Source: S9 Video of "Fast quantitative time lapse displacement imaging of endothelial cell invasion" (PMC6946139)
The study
The authors combine light-sheet microscopy (SPIM) with image registration to measure how a collagen gel deforms around living sprouts of human umbilical vein endothelial cells (HUVEC), which invade the gel from a cell layer in an in vitro model of angiogenesis.

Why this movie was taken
It is a fast local scan of the protrusions of a single sprout, with no drug added to relax the cells. Left: drift-corrected images, cell in grey-white (LifeAct-GFP2, labels F-actin) and 0.2 µm fluorescent beads embedded in the collagen in red. Right: 3D rendering of the segmented sprout (white) with arrows for local incremental matrix displacement, meaning bead positions compared with those 5 min earlier, so the first frame has no arrows. Arrow colour gives magnitude, 0 to 2 µm (blue to red; larger values also red). Arrow direction alone does not tell pushing from pulling. One volume every 4 s for about 20 min; clock in min:s. Cropped volume 61 x 73 x 18 µm. Scale bar 25 µm (right panel).

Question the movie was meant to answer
How do the shape of the protrusions and the displacement of the surrounding matrix change over time, and are the two related?

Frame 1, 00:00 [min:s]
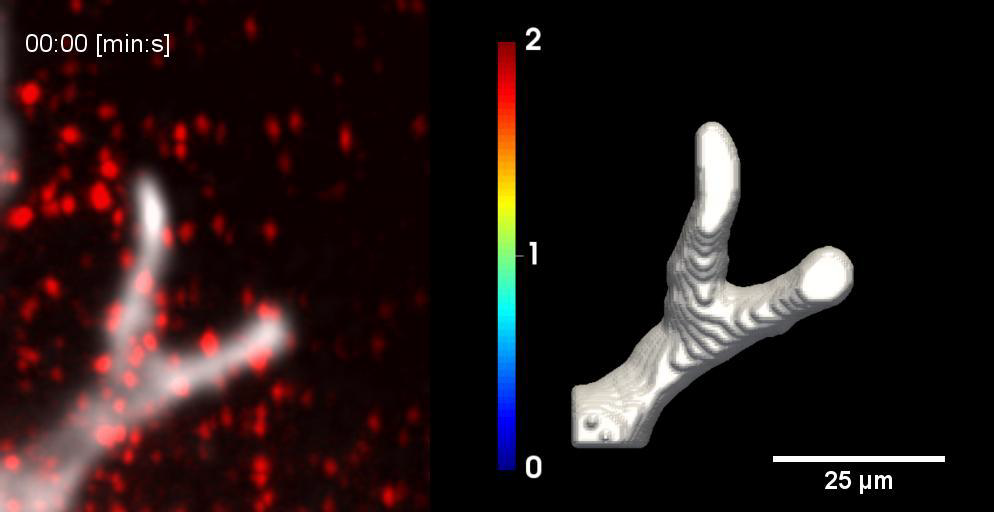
The sprout's leading end has forked into two actin-filled protrusions that reach into collagen from a thicker stalk. In angiogenesis, an endothelial tip cell explores the matrix this way. Actin polymerisation pushes protrusions forward, integrin adhesions grip collagen fibres, and actomyosin contraction pulls on them. From other work, branches compete: those that hold their adhesions can guide the sprout, while others retract.

LifeAct marks F-actin in both branches. The longer, slender one, roughly 25 µm from the fork, curves slightly and is brightest near its tapered tip, which probably means a dense actin bundle there. The shorter, roughly 20 µm branch ends more bluntly, with strong signal along its distal part. LifeAct reports filaments, not force, so neither tip can yet be called growing or contracting. A second actin-positive structure at the edge of the field, on the longer branch's side, is probably a neighbouring cell or sprout that could also load this gel.

The embedded beads report local collagen movement. With no frame from 5 min earlier, there is no displacement yet, and this does not mean the matrix is unstressed: with no relaxing drug, any tension already stored in the gel stays unmeasured. The test is whether matrix movement follows each branch's extension or retraction.

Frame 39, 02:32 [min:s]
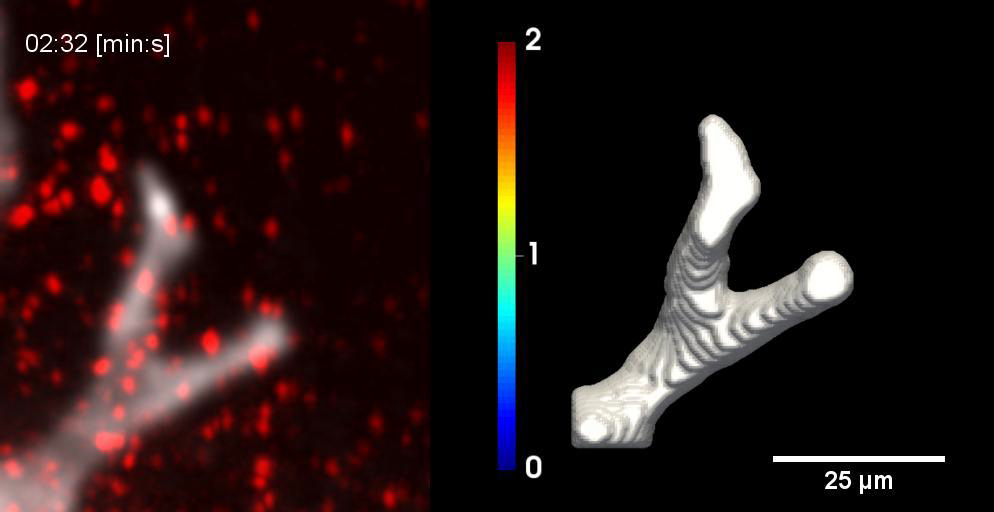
The longer branch is starting a side protrusion from its shaft, while the shorter branch holds its position. About 10 µm behind the longer branch's tip, the side facing its sister swells from about 00:52, becomes angular by 01:40 and projects roughly 3 µm by 02:32. The original tip gains only about 1 µm and narrows. LifeAct is weaker in the new bulge than in the adjacent bright segment, which suggests a young, sparse actin network.

This speed fits local actin polymerisation, probably Arp2/3-branched and Rac-driven, though neither is labelled. A bleb would usually form faster, within tens of seconds. The bright actin segment also shifts slightly toward the bulge, so bending at a collagen contact may contribute.

The shorter branch's tip does not advance, and its distal F-actin fades by about a fifth, more than the stalk's, so some actin there is probably disassembling.

Arrows are still absent, but the beads already move: collagen ahead of the longer tip has gone about 1 µm outward, and gel by the stalk about 0.7 µm rearward. The gel ahead thus moves about as far as the tip, which fits easing tension at least as well as a push.

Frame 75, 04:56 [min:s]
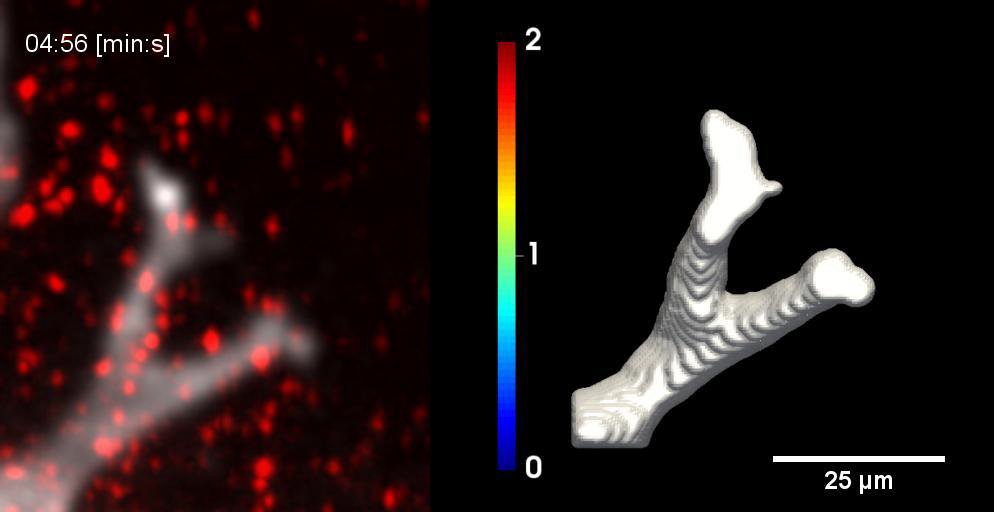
Both branches now explore sideways. The shorter branch ends its pause: from about 02:56 to 03:44 it pushes a rounded lobe roughly 2 to 3 µm beyond its blunt end, angled away from its sister, then largely holds that length. Its earlier stillness was therefore a brief pause, not lasting anchorage. A fast burst followed by a plateau suggests local actin assembly at the end, although LifeAct along the rest of that branch keeps fading, while the stalk's stays steady. A bleb that later gained actin is less likely but not excluded.

The longer branch's side bulge extends into a thin, LifeAct-dim protrusion that reaches about 5 µm farther toward the gap between the branches, while the original tip barely advances. Its dim extension is already visible by 04:32, so the sudden spike in the rendering at 04:56 partly reflects the segmentation threshold. Near the original tip, F-actin concentrates into a compact patch, perhaps by contraction or bundling.

The beads keep moving apart: gel ahead of the longer tip gains about 0.7 µm outward and gel by the stalk about 0.5 µm rearward. Beads beside the shorter tip move about 0.4 to 0.8 µm outward, but had started by about 02:00, before the lobe, so the lobe did not trigger their movement.

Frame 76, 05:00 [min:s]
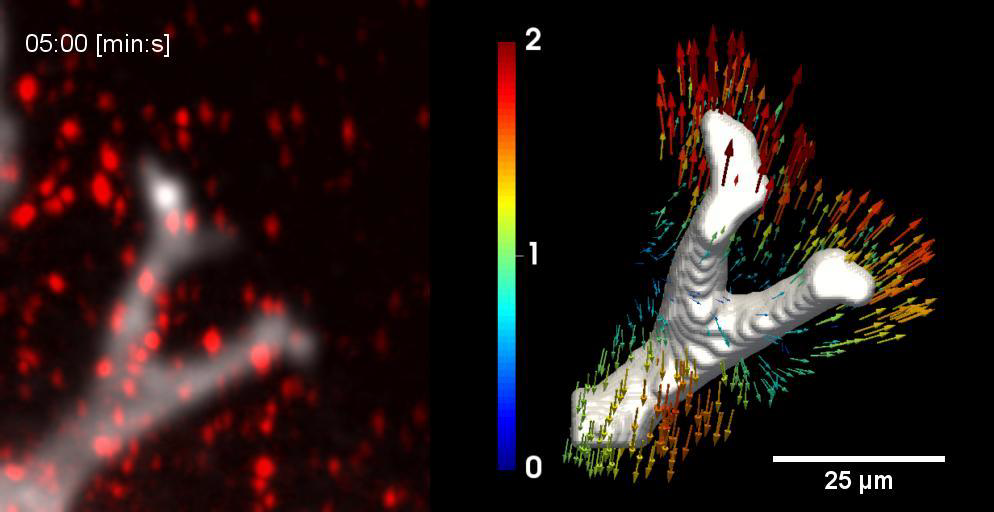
The collagen around the sprout has moved outward over the past five minutes, giving the first readout of matrix coupling. Gel ahead of the longer branch has shifted about 1.5 to 2 µm or more along its axis, gel ahead of the shorter branch mostly 1 to 1.7 µm outward, and gel beside the stalk about 1 to 1.6 µm rearward. The fork is nearly still.

The beads themselves show this movement, strongest near the sprout and weaker beyond it, so it is not drift or a uniform expansion. Over half of the shift ahead of the longer tip came before 02:32.

Each tip advanced about 2 µm over these five minutes, no farther than the gel ahead of the longer one. In other sprouts, beads pushed by a protrusion move much less than the protrusion itself (PMC4763258). Easing actomyosin tension, which lets stretched collagen recoil, is therefore the more likely cause, and would fit the opposite motion at the stalk and the fading of F-actin in both branches. Pushing may add to it; neither is proven.

The arrows sum five minutes, so nothing need have happened suddenly. F-actin is essentially unchanged over these 4 s. The thin side protrusion persists in LifeAct, so its spike vanishing from the rendering is not a retraction.

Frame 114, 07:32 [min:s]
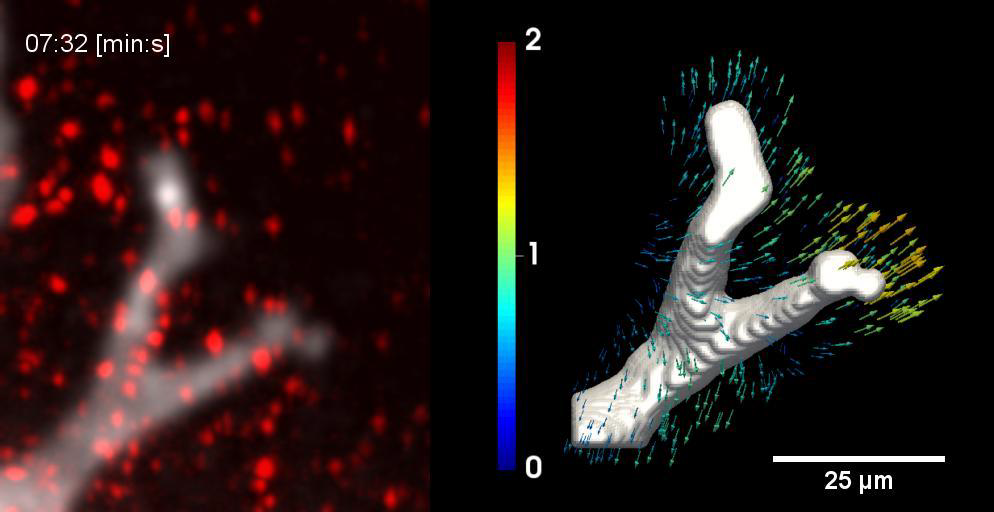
The two branches now part ways: the shorter one keeps remodelling its tip, while the longer one withdraws its side protrusion. LifeAct shows that dim extension shortening to a blunt shoulder by 07:32, so it was a failed probe, probably through actin disassembly or poor adhesion. The original tip broadens and gains about 1 to 1.5 µm. By 05:52 the shorter branch's lobe has become a knob on a narrow neck, and its end lies about 2 µm farther out by 07:32, with F-actin still fading in the knob and shaft.

Matrix movement slows everywhere, but at different times. Around the longer tip displacement falls from about 2 µm to 0.7 µm, and it weakens at the stalk too. Beads there add only 0.1 to 0.3 µm and do not return, so the gel stays where it moved rather than springing back; the fading arrows mean that the early movement has left the five-minute window.

At the shorter tip displacement rises to nearly 2 µm, then eases to about 1.3 to 1.5 µm. Beads there are still creeping outward, by 0.2 to 0.6 µm, alongside the slowly lengthening end. Because this creep began before the lobe formed, the lobe alone cannot explain it; continued release of tension, with some push, is more likely.

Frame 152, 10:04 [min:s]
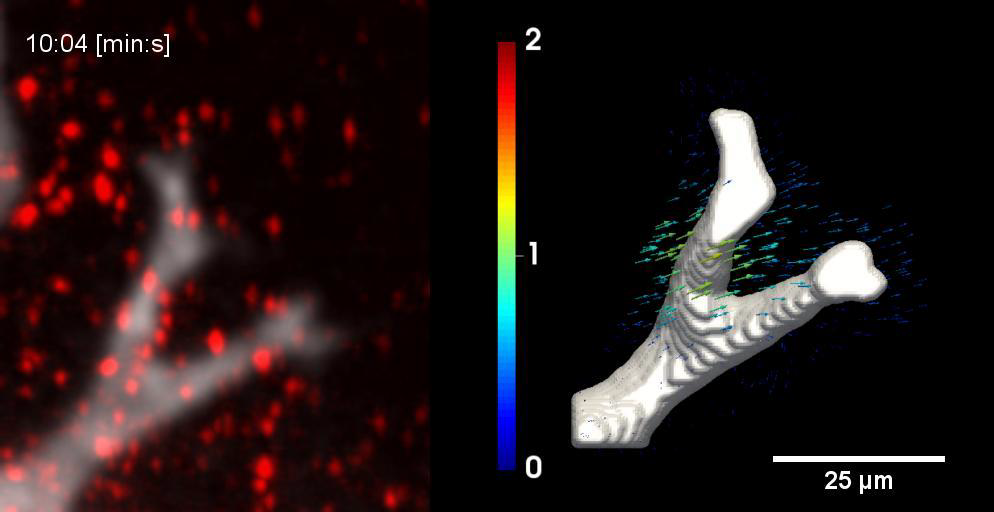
The sprout's tips are now reshaping while the collagen ahead of them is nearly still. On the shorter branch, the side facing its sister widens from about 08:48, merging knob and neck into a broad two-lobed end with little gain in length. The longer branch loses its compact F-actin patch by about 08:48 while nearby actin stays visible, so local disassembly or dispersal is likelier than bleaching. Its tip then narrows and develops a small hook away from the sister.

Near the shorter tip, displacement drops from about 1.5 µm to below 0.5 µm. Beads there reach their farthest point at about 08:00 and have since crept back only 0.2 to 0.3 µm, so the arrows fade mainly because the gel has stopped, not because it sprang back. Gel ahead of the longer tip and by the stalk likewise holds its place, which suggests that the earlier release of tension has run its course.

A local movement of about 1–1.3 µm has built up around the longer shaft, directed toward the sister branch; beads on the outer flank have gone about 0.5 µm that way since 07:32. Both flanks move the same way, which suggests the shaft is carrying adherent collagen sideways, probably through contractile bending.

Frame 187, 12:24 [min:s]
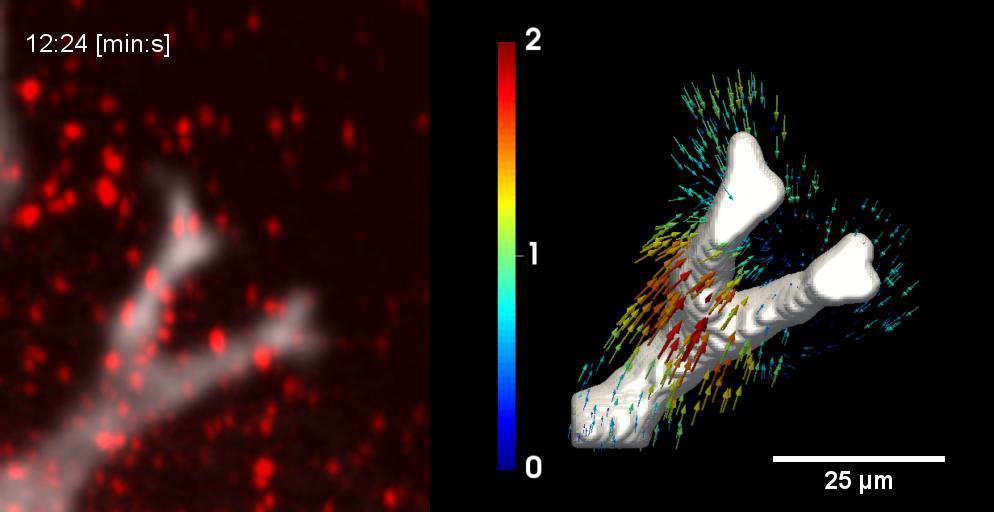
The sprout now appears to be contracting and drawing collagen inward from both ends. The sideways movement at the longer shaft strengthens to about 2 µm and turns forward along the branch. The stalk's gel then joins, moving toward the fork at about 1 to 2 µm per five minutes. Beads ahead of the longer tip turn back from about 10:15 and return nearly 1 µm by 12:24; the arrows reverse only from about 11:12, because each one still includes earlier minutes. Gel beyond the shorter tip follows later and more weakly.

Meanwhile the longer tip thins and its main body retracts by about 2.5 to 3 µm, leaving a LifeAct-dim strand where the hook was. F-actin brightens at its sister-facing shoulder. The shorter tip holds its length, its outer lobe shrinking as its sister-facing lobe extends slightly.

Actomyosin shortening against adhesions that still hold probably explains this. Opposed movements rule out uniform drift, and beads by the stalk move forward by 0.3 to 0.8 µm. The earlier shaft bending now looks like the start of this broader contraction, which has taken back about half of the outward shift that the gel had gained.

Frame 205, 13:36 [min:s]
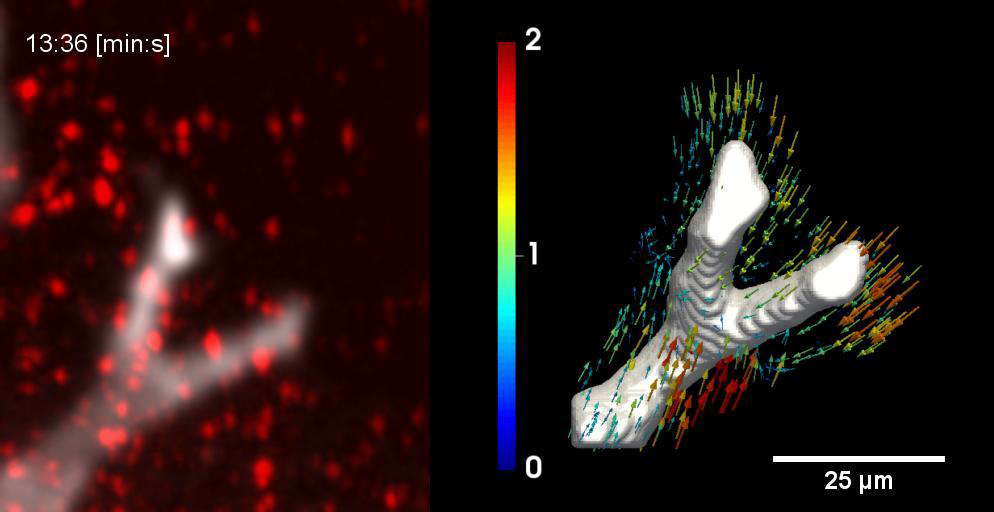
The contraction has shifted toward the shorter branch, which now pulls back along with the collagen around it. Its two-lobed end merges into a single blunt tip as the outer lobe is absorbed by about 13:00, then draws back by roughly 1 µm. Gel beyond it moves toward the fork, its displacement rising from below 1 µm to about 1.5 µm, and nearby beads follow by about half a micrometre. Tip and matrix moving together suggests adhesions that still hold while actomyosin shortens.

The longer tip withdraws another 1 to 1.5 µm, and from 13:12 its F-actin condenses into an intense patch, much brighter relative to the adjacent shaft. Contractile compaction probably explains this, though new assembly could too. Gel ahead of it has nearly stopped moving inward.

The longer shaft swings back away from its sister, and displacement there falls from about 2 µm to roughly 0.5 µm. Beads on its outer flank return by nearly 1 µm in this minute, so the reversal is real, through local relaxation or a changing balance of pull.

Stalk arrows still point forward by up to 2 µm, but this is mostly earlier movement: stalk beads stop advancing at about 13:15, and those near the fork on the longer branch's side already slip back by 0.2 to 0.5 µm.

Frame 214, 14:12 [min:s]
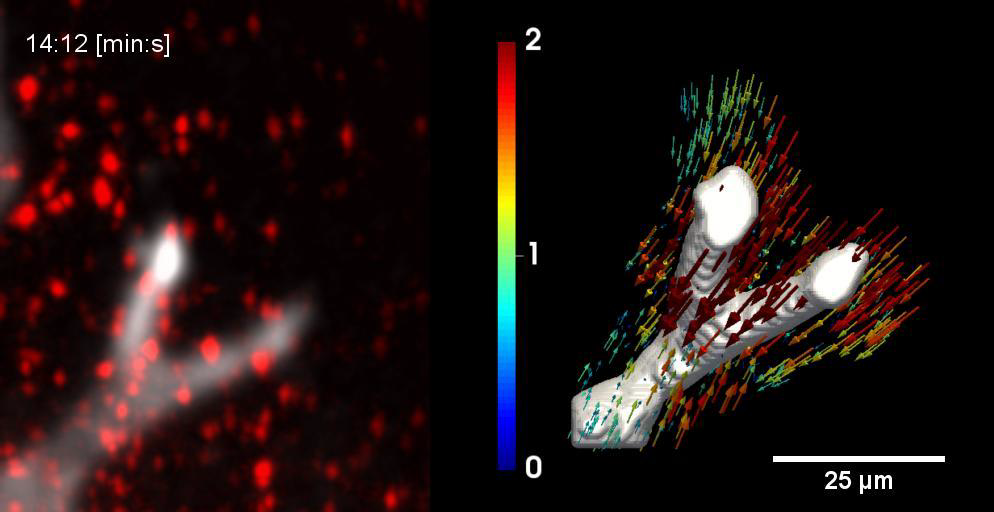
The longer branch is retracting rapidly while collagen between the branches is drawn toward the fork and stalk. Its tip withdraws about 4 µm in 36 s, faster than before, and its F-actin patch moves back with it and rounds up. Gel displacement between the branches climbs from about 1 µm to at least 2 µm by 14:00, and beads there move about 0.5 to 1.2 µm inward in these seconds.

Gel ahead of the longer tip does not follow. Its arrows of about 1 µm are mostly earlier inward movement; the beads have stopped, and a few shift outward by up to half a micrometre. The tip is therefore probably losing its adhesions there and letting go of the collagen, leaving behind the dim LifeAct remnant, now separate from the branch. The shaft and sister-facing flank probably still grip collagen while actomyosin shortens. The shorter tip nearly holds its length despite 1.5–2 µm of inward gel movement, so matrix movement need not mirror the nearest tip.

Drift cannot explain this, because gel ahead and gel between the branches move differently. The stalk's forward arrows are also left over: beads there are nearly still, and those nearest the fork move slightly rearward. The shaft's earlier swing now looks more like the start of this pull.

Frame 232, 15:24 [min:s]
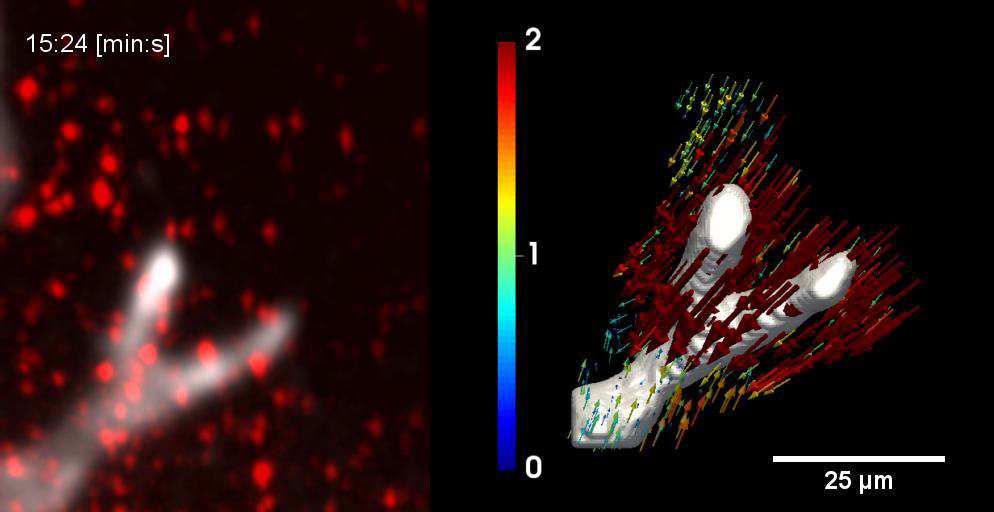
The sprout keeps contracting as a unit, and its inward pull now spreads from the gap between the branches to their outer flanks. Displacement there reaches at least 2 µm, the top of the scale, so its true peak is hidden. Beads beside the shorter branch shift about 0.5 to 0.8 µm toward the fork in 72 s, confirming that some of this movement is new rather than left over within the five-minute window.

The longer branch's retraction slows, losing roughly 2 to 2.5 µm while its tip becomes a smoother oval and keeps its condensed F-actin. Beads ahead barely move; the arrows of about 1 µm there still carry the earlier inward pull. This supports slip at the tip while the flanks grip. The shorter branch, which had nearly held its length, now shortens by about 2 µm and narrows, and from about 15:00 F-actin condenses on its proximal shaft. Actomyosin shortening is probably shared through the fork, though myosin is unlabelled.

Stalk gel no longer converges on the fork. Its forward arrows are left over from before 13:15, while its beads stay still or slip slightly rearward. The pull is therefore one-sided by now, from the branches toward the stalk.

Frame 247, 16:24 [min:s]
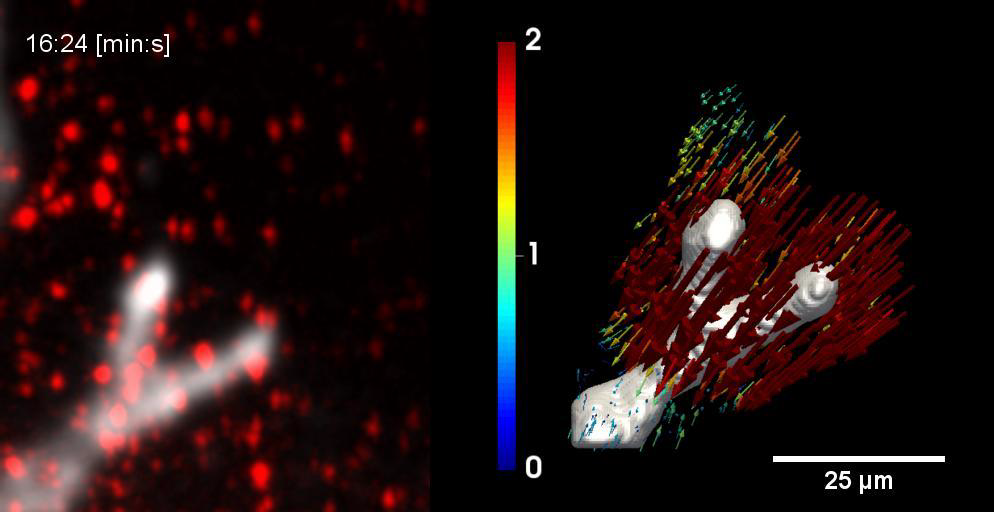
The contraction is now hauling both branches and their surrounding collagen back toward the stalk. The shorter branch withdraws about 3 µm, slightly more than half of it before 15:52, and its tip becomes blunt while its LifeAct brightens. The longer branch withdraws about 2 to 2.5 µm at a fairly even pace, while its end stays packed with F-actin and looks shorter and rounder. A small F-actin-bearing bulge swells on the outer side of the shorter branch's base, and a bright F-actin spot forms in the stalk just behind the fork, so contractile actin is probably gathering there too.

Beads beside the shorter branch move roughly 0.5 to 0.9 µm inward in this minute, so its flanks probably still grip. Its tip moves farther than they do, suggesting that it also slips. Beads ahead of the longer tip stay nearly still, again consistent with weak hold there.

Gel beside the stalk has turned rearward. Its arrows only fall from about 1.5 µm forward to below 1 µm, because they still contain earlier minutes, but the beads move about 0.3 to 0.6 µm away from the fork. The inward pull thus extends past the fork, and the convergence point has shifted into the stalk.

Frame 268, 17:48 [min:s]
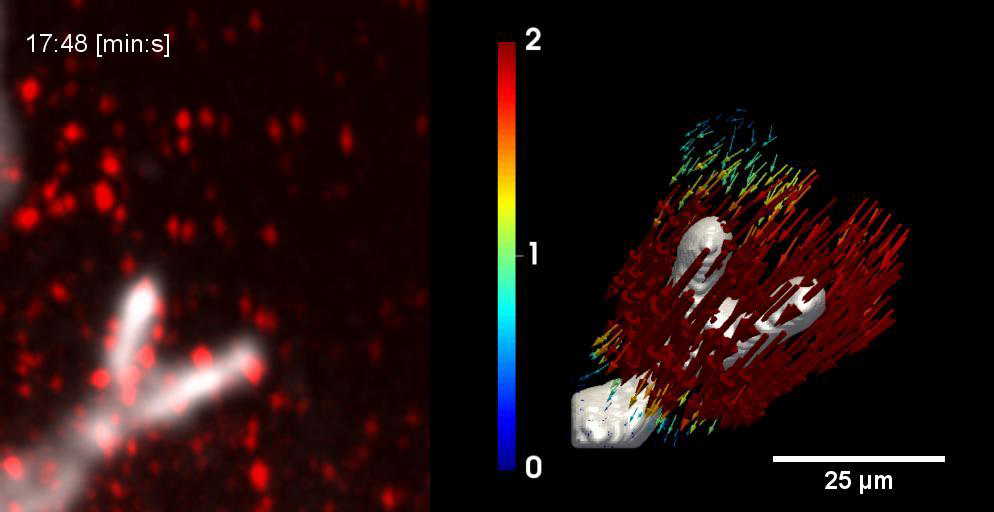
The sprout is still shortening, and its pull reaches past the fork into the stalk. Each branch withdraws about 2.5 to 3 µm over 84 s, somewhat more slowly than before for the shorter one. Beads beside them move only about 0.4 to 0.8 µm the same way, so both tips are outrunning the collagen, probably by releasing adhesions or disassembling actin while the flanks keep some grip.

F-actin builds up in the contracting parts. The shorter branch brightens by about a fifth while the outer stalk does not, and its shaft becomes brighter than its tip. The longer branch's compact patch becomes less dominant as signal grows more even along its shortened shaft, and the spot in the stalk just behind the fork brightens further. Contractile bundling, or packing of the same actin into shorter branches, could explain this.

Flank displacement stays near or above 2 µm, partly carried over within the five-minute window. Far ahead of the longer tip it fades toward 0.5 µm, because the gel there had already stopped following the tip. Near the fork, stalk gel moves rearward on both sides, by about 0.5 to 1.5 µm or more in the arrows, which fits a convergence point inside the stalk.

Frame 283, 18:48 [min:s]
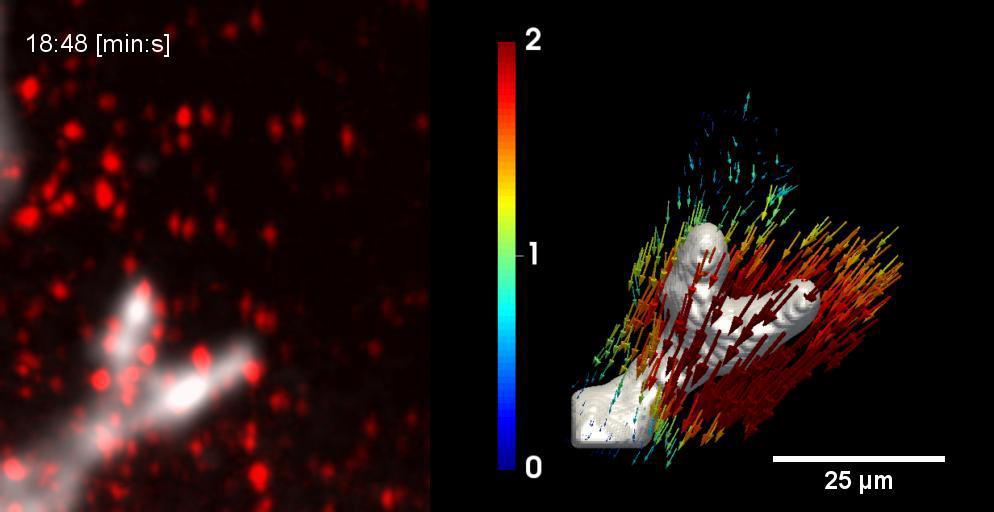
The sprout's contraction slows further, and collagen ahead of the longer tip begins to recoil. Each tip withdraws about 1 µm in 60 s. Beads around the fork and the base of the shorter branch still move up to 0.6 µm rearward, whereas those beside its distal part nearly stop. Pulling and gel resistance are probably approaching balance there, although plastic rearrangement of collagen could also hold the deformation without sustained tension.

Beads ahead of the longer tip do the opposite, shifting outward by about 0.4 µm after lying still while the tip withdrew. In other sprouts, collagen freed by a retracting protrusion moves away from it in this way (PMC4763258), so lost adhesion is a likely cause.

F-actin redistributes between the branches. From about 18:16 it condenses into a bright patch on the shorter branch's proximal shaft, where it had been gathering already, while the longer branch's shaft dims, especially by 18:48. Contractile bundling on one side and actin disassembly on the other would explain this.

Displacement falls from at least 2 µm to about 1–1.5 µm at the longer branch's outer flank, mostly after 18:28, as the five-minute reference passes the rapid pull near 13:36–14:00. Gel beside the shorter branch stays near or above 2 µm, retaining its later inward pull.

